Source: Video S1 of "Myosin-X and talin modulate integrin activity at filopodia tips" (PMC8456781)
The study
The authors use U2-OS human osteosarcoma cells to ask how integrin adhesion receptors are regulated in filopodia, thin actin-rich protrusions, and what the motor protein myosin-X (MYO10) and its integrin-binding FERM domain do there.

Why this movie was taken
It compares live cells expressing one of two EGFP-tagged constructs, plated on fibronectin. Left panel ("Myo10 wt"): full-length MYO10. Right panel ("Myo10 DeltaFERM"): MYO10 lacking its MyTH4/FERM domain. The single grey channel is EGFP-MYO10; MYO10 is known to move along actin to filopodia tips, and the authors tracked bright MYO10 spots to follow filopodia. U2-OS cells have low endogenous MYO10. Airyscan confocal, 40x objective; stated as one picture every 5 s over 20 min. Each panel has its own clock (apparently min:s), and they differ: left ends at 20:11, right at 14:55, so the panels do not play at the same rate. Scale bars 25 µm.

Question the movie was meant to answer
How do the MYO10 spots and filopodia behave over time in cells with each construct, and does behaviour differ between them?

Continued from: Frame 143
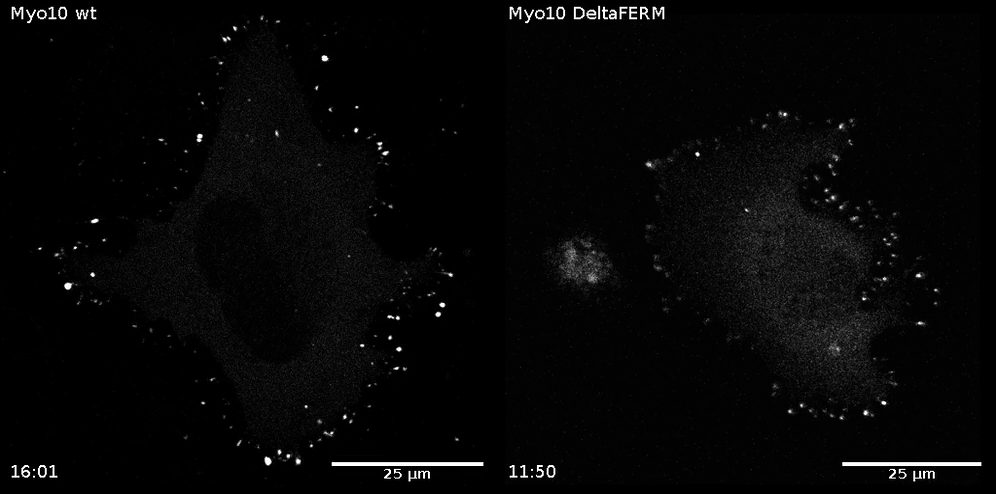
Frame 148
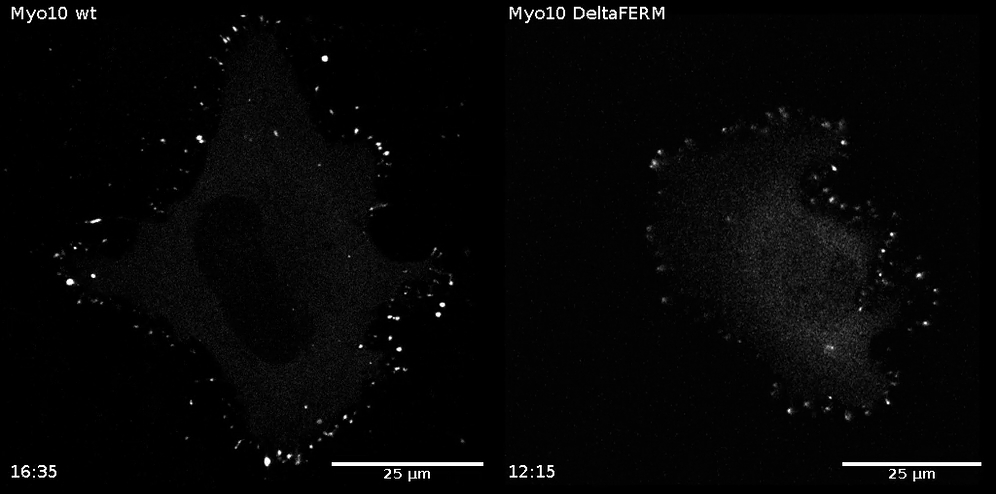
Most wild-type tips hold position over 34 s while DeltaFERM MYO10 keeps being re-sorted over 25 s. Around the wild-type tapering process, one MYO10 spot stretches into a streak and the brightest tip draws in only about 0.7 µm; the opposite pair and bottommost tip stay put, so growth and rearward flow remain close to balance there. The long lower-right tip is sharp at 16:14, then turns faint and fuzzy by 16:35 without retracting, which looks more like lifting out of focus than losing its MYO10.

In the DeltaFERM cell, the upper-left focus broadens, then divides into two neighbouring foci by 12:15, perhaps as filopodia separate. The focus at the top of the upper margin weakens into smaller spots, though slight defocus could contribute.

The compact spot inside that margin jumps about 2 µm by 11:55 and is gone by 12:00. That is too fast for ordinary retrograde flow, so my earlier flow explanation weakens; a vesicle or a filopodium folding over the cell fits better. The internal spot also makes a dimmer run of about 2.5 µm after 12:10.

The lobed body vanishes, reappears about 8 µm away at 12:00, then vanishes again, supporting a floating cell or fragment.

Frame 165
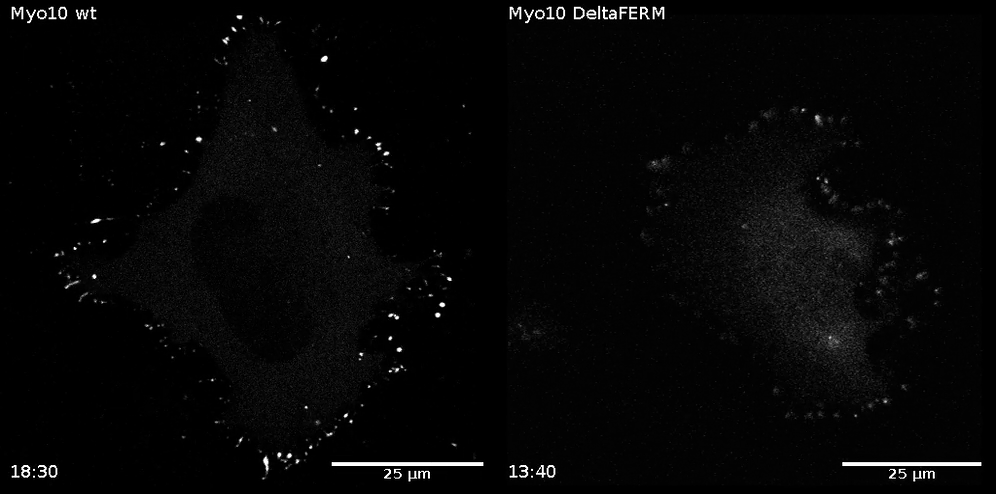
A long-stable wild-type tip now comes apart, so holding position for minutes does not guarantee that a filopodium keeps its MYO10. The brightest tip beyond the tapering process stays compact until about 17:15, then gives way to small spots and streaks by 18:09. It does so after the process's lamella has reached it, so the advancing edge may be taking over its actin, or motors may be moving onto split bundles. The bottommost tip also draws out into an outward streak about 3 µm long, back to the level it held early on, while the opposite pair holds. The lower-right tip, blurred for over a minute, is sharp again by 18:23: it had tilted out of focus rather than lost its MYO10. The contrast with DeltaFERM is therefore one of degree.

The DeltaFERM margin dims and blurs broadly after 12:45, most likely from a focus shift, so I would not call this MYO10 loss. At the mouth of the bay, however, MYO10 stays sharp: it forms a row, bends, straightens into a three-spot chain by 13:10, then breaks up by 13:25. Its sharpness against blurred neighbours suggests a filopodium lifted off fibronectin and swinging freely, probably carrying motor clusters along its actin.

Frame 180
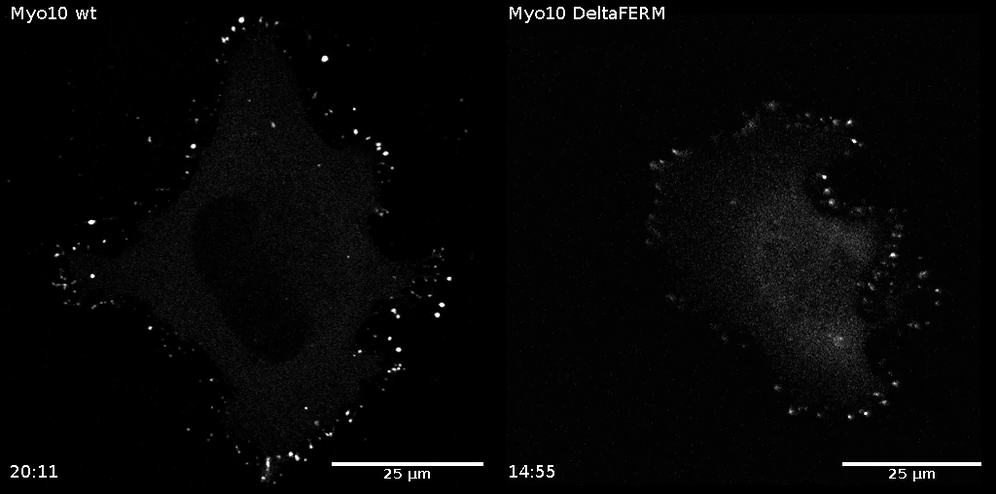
The wild-type cell ends with many MYO10 tips still in place, although some filopodia are coming apart. The opposite pair and the isolated tip right of the upper process hold for 101 s, probably balanced or gripping fibronectin. The tapering process is now a broad lamella that has moved up among tips which stayed put, and small spots fringe its edge where the brightest tip stood. Just above, one streak condenses into a compact tip by 19:37. The bottommost streak keeps its length, then splits into spots by 20:11, perhaps as motors separate along the bundle or its filaments splay. The lower-right tip moves out about 3 µm by 19:10 and is then hidden by the scale bar.

In the DeltaFERM cell, sharp foci return at the upper-right margin and a chain of spots lines the bay mouth, supporting defocus rather than MYO10 loss earlier. One lower-left tip brightens by 13:50, holds about 30 s, then fades by 14:30, so turnover continues.

Overall, motor-driven tip accumulation survives without MyTH4/FERM, while marginal tips sit closer to the cell and persist less. Lost integrin coupling could explain this, but adhesion is not measured and each construct is represented by one cell.

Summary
MYO10 walks along filopodial actin and collects near the barbed ends, where growth competes with retrograde flow; its MyTH4/FERM domain can link it to integrins. Both constructs form marginal spots from 00:00. In the wild-type cell, many compact tips hold for minutes, and the pair opposite the tapering process holds to 20:11. Others move with MYO10 at the tip: the outermost tip sweeps back and forth by 3–6 µm, blurring near 04:17, and leaves the field by about 13:50. A lower-right tip, still until 07:40, then grows about 14 µm in steps by 16:01, and two tips above the tapering process are drawn about 6 µm toward the cell and merge. That process broadens into a lamella among its stationary tips. Some long-stable tips come apart late (17:15–20:11).

DeltaFERM foci repeatedly spread, fade and re-form, for example lower left at 02:10–03:10, upper left at 06:15–06:55 and beside the cleft at 08:15–08:50. That cell's arm below the bay draws back by 14:55 while its body bulges into the bay. Spot contrast slides from about 05:30, first on the left, and defocus after 12:45 limits reading of its late dimming.

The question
The movie answers partly. Both constructs reach peripheral spots, so motor-driven accumulation does not need MyTH4/FERM. About half of wild-type spots lie more than 2 µm beyond the cell body, against 11–18% for DeltaFERM. Early on, while both cells are in focus, about 63% of wild-type sites still hold a spot within 0.5 µm a minute later, against about 30% for DeltaFERM: roughly 14% around most of its margin, but 56% in the bay and beyond the arm. The difference is therefore local and one of degree, since wild-type tips also sweep, shorten and disperse. Reduced integrin coupling fits, but neither integrin activity nor adhesion is shown. Another partner could matter: in U2-OS cells the FERM domain also brings lamellipodin to tips, and losing lamellipodin makes MYO10 spots slightly more mobile (PMC10022686). Spot persistence is not filopodium lifetime, shafts are mostly invisible, and there is one cell per construct, so tracking across many cells is needed.

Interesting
1. DeltaFERM spots beyond the arm below the bay remain near their starting positions as the cell body withdraws (00:00, 10:40, 14:55). They may mark retraction fibres anchored without MYO10's integrin-binding domain. The spots' persistence is fairly clear, though their identity and the anchorage are uncertain. Imaging actin, membrane, active β1 integrin and talin, with integrin blocking, would test this.

2. Neighbouring wild-type filopodia behave independently: the outermost tip sweeps at up to about 0.2 µm/s while the brightest tip near it stays put (00:00–09:21). This is several times faster than rearward flow in other myosin-X filopodia (PMC6689027), so its end is probably unattached and bending; tip sweeping is known elsewhere (PMC8960877). I am confident of the motion, less of its cause. Volume imaging with actin and paxillin or talin would separate bending, growth and gripping.

3. Two internal DeltaFERM bodies move in stop-and-go fashion: a perinuclear cluster runs about 4 µm at 07:40–08:05, and a separate compact spot runs from 09:15 and reverses at 11:15–11:25. This suggests vesicle transport, with aggregates possible; confidence is moderate to low. Endosome and microtubule markers, nocodazole, and a PH-domain mutant would test it, as would looking for similar runs in more wild-type cells.

